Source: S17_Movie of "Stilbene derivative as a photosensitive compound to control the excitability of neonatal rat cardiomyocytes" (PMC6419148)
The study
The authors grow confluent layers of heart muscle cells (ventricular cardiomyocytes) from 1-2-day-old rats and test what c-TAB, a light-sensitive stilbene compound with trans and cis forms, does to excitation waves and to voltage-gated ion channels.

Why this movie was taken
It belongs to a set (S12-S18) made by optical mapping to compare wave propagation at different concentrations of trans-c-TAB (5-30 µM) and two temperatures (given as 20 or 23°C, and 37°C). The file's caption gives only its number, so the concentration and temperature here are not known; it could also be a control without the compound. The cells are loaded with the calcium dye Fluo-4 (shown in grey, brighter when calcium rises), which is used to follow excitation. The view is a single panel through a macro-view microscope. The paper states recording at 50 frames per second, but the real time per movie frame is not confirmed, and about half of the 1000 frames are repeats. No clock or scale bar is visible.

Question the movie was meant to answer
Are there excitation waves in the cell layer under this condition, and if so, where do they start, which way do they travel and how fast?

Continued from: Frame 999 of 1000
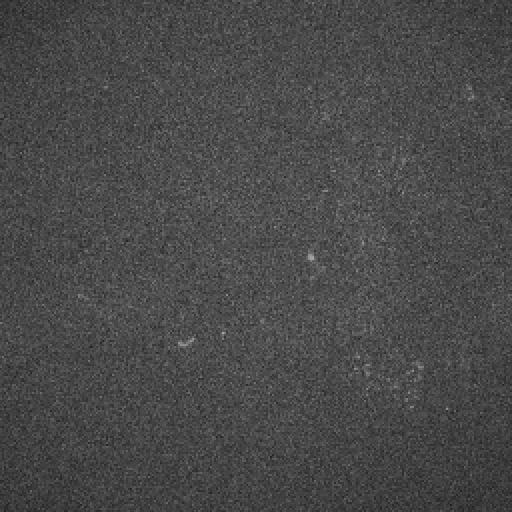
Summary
The layer works as an excitable network: current passing through gap junctions brings neighbours to threshold, calcium rises, then pumps and exchangers clear it while excitability returns. Frames are converted at about 100 per second, assuming 50 new exposures per second and half repeats; this is unconfirmed.

A wave is already in progress at the start: cells near the right edge are lit in the first frames, and activity moves inward, then down the lower right-central layer, ending by frame 117 (1.2 s). New waves enter at the right edge near frames 183, 411, 643 and 875 and repeat this route, firing many of the same cells every 2.2-2.4 s. In every pass a second arm enters the upper right from the top edge and moves down, in later passes about 0.3-0.5 s after the right-edge entry. Wavelets climb from the bottom edge near frames 185 and 671 only, and one enters the upper left (frames 295-405). The first four passes fade short of the lower border; the fifth is under way at the end. Most of the left half shows no travelling signal.

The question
Largely answered, except absolute speed and treatment. Excitation waves are present: successive cells light and recover in order. They enter from beyond the right edge, move inward, then turn downward. The source is never seen, so pacemaker and re-entry both remain possible. Local speed is about 0.33-0.45 field widths per second (median 0.37) if the timing holds; no scale is known. Companion movies S12, S14, S15 and S16 show the same field, with the same fixed spots. There, cells across much of the layer fire, including the left half, so the silence of the left half here is a loss of detectable excitation, not simply a lack of responsive, dye-loaded cells. S12 and S14 show activity about every 0.6-0.7 s, and probably faster waves. This pattern fits depressed excitability, as the related trans-azoTAB causes by reducing sodium and calcium currents (PMC4807758), but cooling could do the same, and the dose and temperature of each movie are unknown.

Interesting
First, the excitable area shrinks to the right third plus small patches, yet speed there matches S15 and S16 (about 0.4 field widths per second). Conduction may therefore fail region by region rather than by uniform slowing. I am fairly sure of the pattern, not the cause. Pacing the silent left half and recording voltage would show whether it is inexcitable or merely not reached.

Second, passes 2 and 5 spread as a broad band beside and above the central spot, while passes 1, 3 and 4 stay narrow, though the lower route is nearly identical. Marginal tissue that responds to only some waves could explain this. Confidence is moderate, with five passes. Longer recording and pacing at several rates would test it.

Third, the first four passes stop in the same zone, even when no bottom wavelet preceded them. Weak current supply to the tissue ahead could explain this, but few responsive cells are detected just below in S12, S14, S15 or S16, so poor detection or sparse myocytes may contribute. Staining for connexin-43 and cell type would separate these.

